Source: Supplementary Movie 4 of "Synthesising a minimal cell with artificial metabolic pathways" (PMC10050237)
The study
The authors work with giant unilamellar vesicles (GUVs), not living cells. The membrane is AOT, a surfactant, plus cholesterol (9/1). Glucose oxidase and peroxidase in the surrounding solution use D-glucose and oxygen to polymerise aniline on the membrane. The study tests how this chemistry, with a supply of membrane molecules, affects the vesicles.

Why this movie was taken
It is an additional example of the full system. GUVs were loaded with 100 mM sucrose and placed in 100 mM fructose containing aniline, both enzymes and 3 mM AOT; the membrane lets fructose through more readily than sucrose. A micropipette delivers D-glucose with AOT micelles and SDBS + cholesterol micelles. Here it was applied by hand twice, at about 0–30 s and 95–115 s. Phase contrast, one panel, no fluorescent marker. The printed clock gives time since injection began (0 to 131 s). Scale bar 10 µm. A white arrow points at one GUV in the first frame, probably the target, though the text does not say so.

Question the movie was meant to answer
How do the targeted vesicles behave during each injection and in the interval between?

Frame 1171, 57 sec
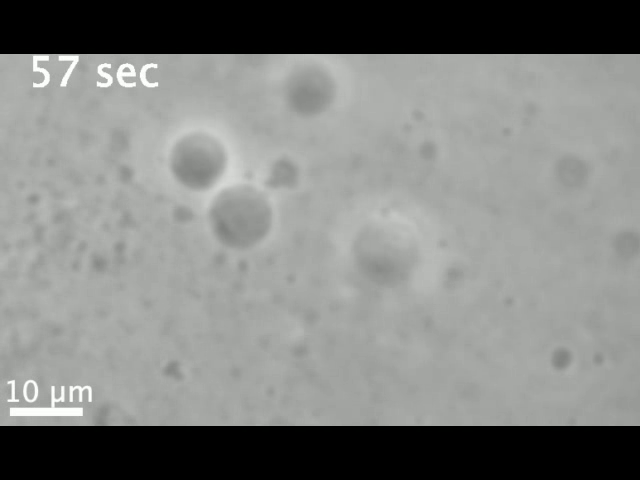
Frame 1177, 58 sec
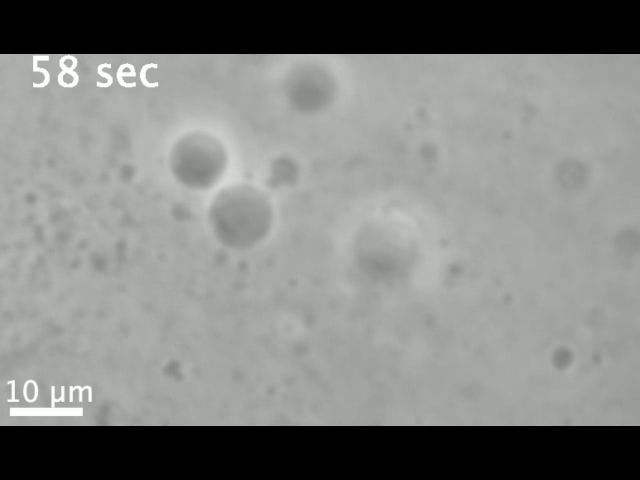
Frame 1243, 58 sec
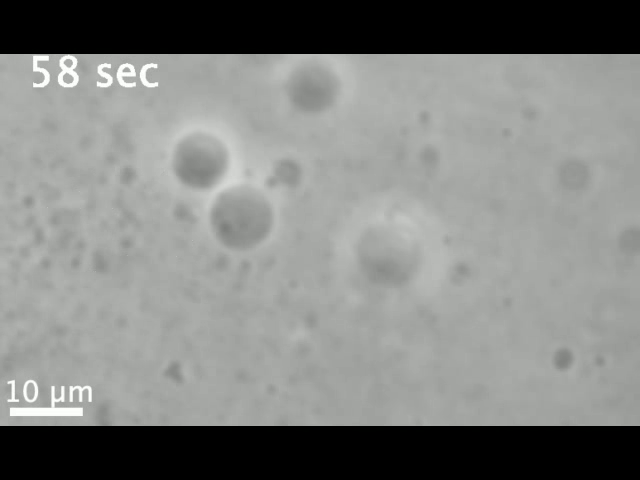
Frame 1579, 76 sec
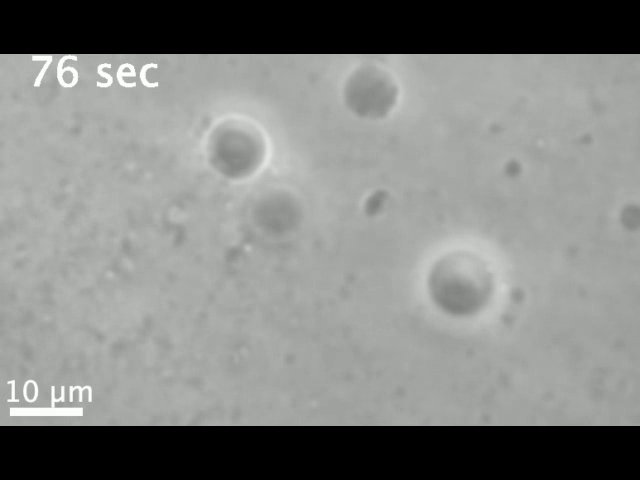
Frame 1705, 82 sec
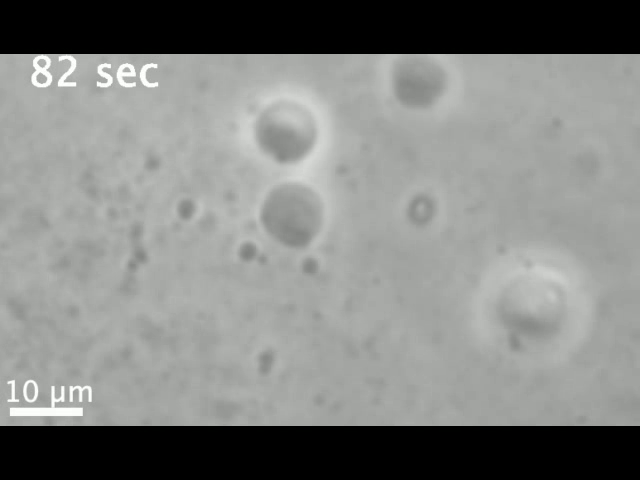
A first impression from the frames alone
Daughters become darker and higher in contrast than their parent, opposite to what dilution predicts. A daughter starts with the parent's lumen, and a smaller, swelling one should look paler. Instead the second daughter becomes darker with a stronger halo than the larger target, and the roughly 5 µm second-feed daughter goes from a faint lobe to a body darker than its 8 µm parent. The target goes from dark and haloed to pale and flat even when its outline is sharp (69-73 and 114-119 s). Depth and phase optics could produce much of this. A more interesting possibility is that the parent loses sucrose through transient pores at each division, which would explain both its paleness and its failure to swell; polymer or dense membrane on the daughters is another.

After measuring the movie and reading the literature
Daughter vesicles gain contrast, but so do bystanders
Three of four tracked daughter vesicles became darker or more strongly haloed after budding, but so did two of two undivided neighbours in the same movie while the parent hardly changed, so the parent losing its contents at each division does not explain it; the actual cause was not established.

The first reader saw daughters growing darker and more haloed than their parent, contrary to dilution, and suggested that the parent loses sucrose at each division. First, the limits: the tests that would settle the cause, a z-stack or quantitative phase image with a lumen dye, cannot be run here, and my own ON/OFF test of the feed gave mixed results.

What is seen. Three of four tracked daughters gain contrast. The second daughter's darkest tenth goes from -21 to -32 grey levels and its halo from 18 to 32 between about 35 and 65 s. The lower second-feed daughter goes from -15 to -29 in mean level while growing from 2.0 to 2.5 um. The right second-feed daughter stays flat. Two parts of the claim fail: averaged over its body, the second daughter is not darker than the target at 55-75 s (-16 vs -17), and the target is not pale then. The target pales only around the second feed and partly recovers.

The control in the field speaks against a parent-only cause. Two of two undivided neighbours darken too, one from -7 to -20, though it was soft-focused early. In Movie 3 three of three offspring gain, including the larger one, and one bystander does not; in Movie 5 one of two sisters gains; Movie 6 is weak; in sucrose-matched Movie 2 the daughter ends paler than its mother.

What is untested. The feed carries 20 mM AOT and 100 mM SDBS, enough by my estimate to raise the outside index and mask contrast. The target's fall at the second feed and both Movie 6 parents fit this. Against it, neither this target nor Movie 3's shows a sustained drop when feeding starts, Movie 5's vesicle gains during continuous injection, and two daughters here do not fade during the second feed. Optics contributes: vesicles lie at different depths, and simulated phase contrast makes small spheres as dark as large ones. Yet second daughter and target touch, are sharp together and still differ in halo. One image pair in Supplementary Fig. 5c shows a GUV inflating without feed or division and, by eye, not fading, so dilution may be a poor predictor of contrast in this system.

The paper's Fig. 5a displays the pale-to-haloed change without comment. Contrast loss by sucrose leak (PMC9780837) and pale buds (PMC6336860) are known. Verdict: the contrast gain is partly confirmed, is not specific to daughters here, and its cause remains open; the pore-loss reading is not supported.

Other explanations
1. Parent loses sucrose through pores at division (about 12%). For: target does not re-swell (4.25 um for about 45 s, then 3.97), ends with lowest contrast, pales during the second feed. Against: no net fall in best-focus contrast after its first two divisions; D2 starts no darker than it; 2 of 2 undivided bystanders gain. Loss at the second feed is not excluded, though the later rise (-20 to -25) needs another cause. Untestable here: needs a lumen dye.

2. Depth/focus alone (about 20%). For: separate focal planes; halo and bright crescents in off-plane vesicles; U, D1 and the early Movie 3/5 offspring were soft at their pale time points. Against: D2 vs target in the same sharp frames, and D1 at its own focus. Needs a z-stack.

3. True gain of optical excess in swelling vesicles, cause unknown (about 18%). For: gain accompanies radius growth in D2, F and U; Movie 3's 2b gains while the paper plots its volume rising 0.63 to 1.22; Supplementary Fig. 5c shows one GUV, inflating for 600 s with no feed and no division, that by eye has not faded (one unmeasured image pair). Against: fructose entering with water at the medium's composition adds no index excess; R and the Movie 3 bystander do not gain.

4. Polyaniline or dense membrane on daughters (about 5%). For: the chemistry exists. Against: a thin film should give a rim rather than a filled body (inference); bystanders gain too. Untestable in grey-level video.

5. Display or gain change (under 5%). Background constant; Movie 3 bystander flat.

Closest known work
Nearest, both opened.
PMC9780837: sucrose-filled GUVs in glucose lose phase contrast as sugar leaks through light-induced pores; lumen grey level is the readout. Same: sugar-index contrast as a lumen reporter. Differs: there the permeabilised vesicle fades; here offspring and bystanders gain.
PMC6336860: giant vesicles budding by lipid synthesis; buds look paler than mothers in phase contrast. Same: pale newborn bud. Differs: no later darkening in the passages read; other chemistry.
Abstracts only: PMC4197780 and PMC8323123, solute loss or exchange through transient pores in swelling or illuminated GUVs.
Left as new: only the description that swelling offspring, and some undivided vesicles, gain phase contrast after feeding. The authors' earlier AOT/polyaniline reproduction paper was not found in the searchable set.

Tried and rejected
- My first claim that Movie 3's target loses contrast within 15 s of feeding: withdrawn; dense sampling shows a transient dip, no trend (rho -0.16).
- 'Not evident in Movie 6' by eye: replaced by measurement.
- First radius fits hit their upper bound; redone. D1, late D2, M5 and one M6 daughter radii are unreliable when defocused.
- First simulation used a narrow ring and overpredicted contrast; rerun.
- A check failed on reading a file; redone in a check. Debris beside the target changes with focus and is no clean control.
- Sucrose-rich layer at the chamber bottom and osmotic over-pressure storing sugar: rejected by inference (diffusion over micrometres; lysis tension).
- Movie 6's last samples are a held freeze frame (identical values), so its late pair counts as one observation.

